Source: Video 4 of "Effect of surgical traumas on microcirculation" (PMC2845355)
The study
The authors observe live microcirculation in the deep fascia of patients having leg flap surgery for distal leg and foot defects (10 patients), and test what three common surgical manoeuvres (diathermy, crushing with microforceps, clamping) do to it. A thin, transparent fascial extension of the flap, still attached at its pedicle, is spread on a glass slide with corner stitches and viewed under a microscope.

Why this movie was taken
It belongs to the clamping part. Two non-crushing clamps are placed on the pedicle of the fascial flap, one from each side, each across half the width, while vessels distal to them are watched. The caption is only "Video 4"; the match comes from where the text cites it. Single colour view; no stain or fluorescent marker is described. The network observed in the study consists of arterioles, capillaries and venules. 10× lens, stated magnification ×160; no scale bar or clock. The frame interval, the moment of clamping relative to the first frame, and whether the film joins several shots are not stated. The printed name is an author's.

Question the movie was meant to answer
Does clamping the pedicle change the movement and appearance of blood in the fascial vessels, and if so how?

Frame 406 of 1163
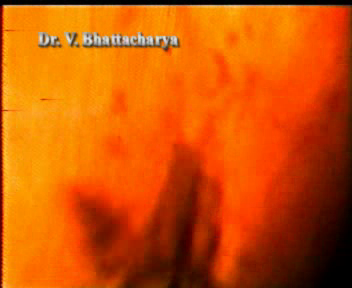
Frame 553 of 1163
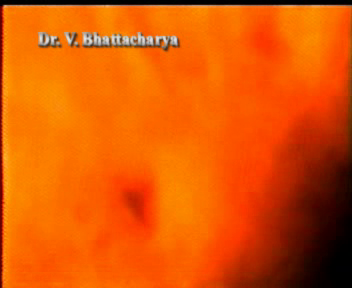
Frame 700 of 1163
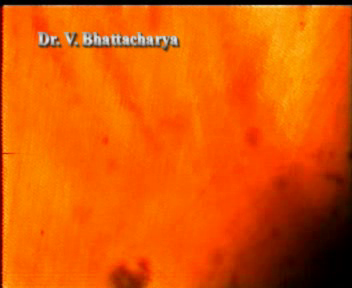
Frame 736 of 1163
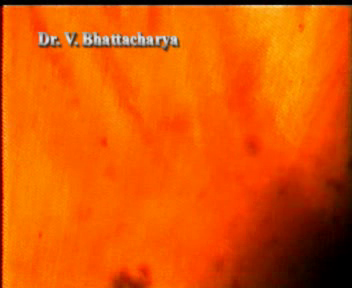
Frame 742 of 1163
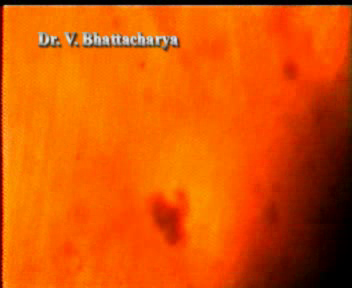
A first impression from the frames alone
The bubbles persist for hundreds of frames, which plain steam should not do. Seen: clear-centred, dark-rimmed spheres of several sizes grow along the shaft within some ten frames, and rings and a packed clump are still there at 498, 564 and 814. Established: pure water vapour condenses quickly once its surroundings cool below boiling. Inference: if heating made these spheres, most must now hold non-condensable gas (degassed air, electrolysis gas or tissue breakdown gas), or they are liquid, such as fat melted from adipocytes. Entrained air is the non-thermal alternative. My notes treated steam as the leading heated-electrode explanation and dismissed fat because the spheres appeared fast. Persistence weakens pure steam and reopens fat. Each option implies a different injury to the fascia.

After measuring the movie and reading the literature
Bubbles left by an instrument last and shrink
Bubbles that appeared suddenly along an instrument touching a patient's tissue lasted for hundreds of video frames, and six that could be followed slowly shrank, which fits ordinary gas better than steam or melted fat.

What cannot be known comes first. The film carries no record of current, temperature, frame rate or scale. I had taken the instrument for the diathermy needle. The paper does describe one, but Fig 3a shows a very similar rod with a bright halo as forceps pressing on a vessel. Heating is therefore likely but unproven. File numbers do not follow the text: the files called 1, 2 and 3 match Figs 3c, 4a and 2b, so this is probably not the clamping film.

The observation holds, for one event. With the tip nearly still, bubbles erupt along the shaft between frames 389 and 401; the dark outline widens 1.5 to 2 times, partly through defocus. The instrument then leaves. A clump is present from 409 until the cut at 815/817. Identity across withdrawal is not tracked, and the largest early bubbles are never seen again, so many may have collapsed. Of 14 candidates detected at 563, 6 were re-found automatically at 813. Some misses lie toward the dark corner and one of these was found by hand, but others are simply not seen. Persistence is thus true of the clump and of some single bubbles, not of all.

The first reader missed that the survivors shrink. Six of six followed bubbles are smaller after about 250 frames. Blurring and real defocus enlarge the outline, so focus is not the cause. The bubble pattern contracts by 7% while the fascia changes by about 2% or less; if all of that were optical, four of six still shrank by 15-23%, one is within scatter and the largest did not shrink. The losses are uneven, so no simple law is shown.

Steam cannot be the main content of bubbles that last this long, on established physics. Fat is disfavoured because oil should not shrink in seconds. With assumed rate and scale, the raw loss suits air or hydrogen in saturated fluid better than bare CO2. I favour gas from heating or electrolysis, at about 65%; air carried in without current remains at 20%.

The eruption is absent from all three other movies, and Video 1 has one lasting ring with no instrument in view. A word search of the paper finds no mention of bubbles. Elsewhere the matter is ordinary: electrosurgery in saline makes bubbles, small ablation bubbles dissolve in 6-10 s, and dissolved air prolongs heated bubbles. What is left is six shrinking bubbles over human fascia. They say little about the injury.

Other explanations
Entrained air with no current (20%): gives the same lasting, shrinking gas bubbles, and Fig 3a allows a forceps prong. Against it: eruption along the shaft while the instrument is nearly still. 
Melted fat (8%): would persist, float and merge, but should not lose radius in seconds; 4 of 6 did so beyond any magnification change. Thick dark rims also suit gas, but rim optics were not calibrated. Adipocytes are not evident in this field, unlike Videos 2 and 3. 
Pure steam in the bubbles that remain (2%): should condense at once away from heat. Steam may have filled the large early ones, none of which is seen later. 
Bubbles already present and only brought into focus (5%): focus does move during 391-403, but bubbles enlarge over those frames and were not evident before. 
Electrolysis or tissue-breakdown gas as the main residue: within the non-condensable class, not separable here.

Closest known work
Nearest, PMC12813644 (opened, passages): ablation microbubbles come from electrolysis, boiling and degassing, and those under 38 um dissolve in 6-10 s; same mechanisms and time scale, but pulsed field in blood. PMC12867568 (opened): electrosurgery in saline makes bubbles by vaporisation and electrolysis; no single-bubble fate. PMC4685194 (opened): heated bubbles last minutes because they contain dissolved air, pure vapour would condense at once, and R squared falls linearly; laser heating of nanopillars. PMC13119538 (abstract only; word search of it gave no match): radiofrequency wire makes microbubbles in tissue. Left as new: only the shrinkage of six bubbles over human fascia, in one film.

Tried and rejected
Radial-profile fit failed; the first half-depth script returned nothing; replaced by a check. Bubble E was first paired with a spot at 813 (3.9->3.3-3.4 px); the contracted constellation places that spot at G or merged F+G, so it was dropped and E counts as not seen. F, G, I, K overlap or have low solidity and were left out (I fell from about 3.4 to 2.2-2.5). L, M, N are too faint to call lost. My earlier statement that defocus enlarges outlines only slightly was wrong: it adds up to about 0.6-0.7 px for B; the direction still argues against a focus artefact. An instrument-width comparison with Video 3 failed on thresholding and is not used.

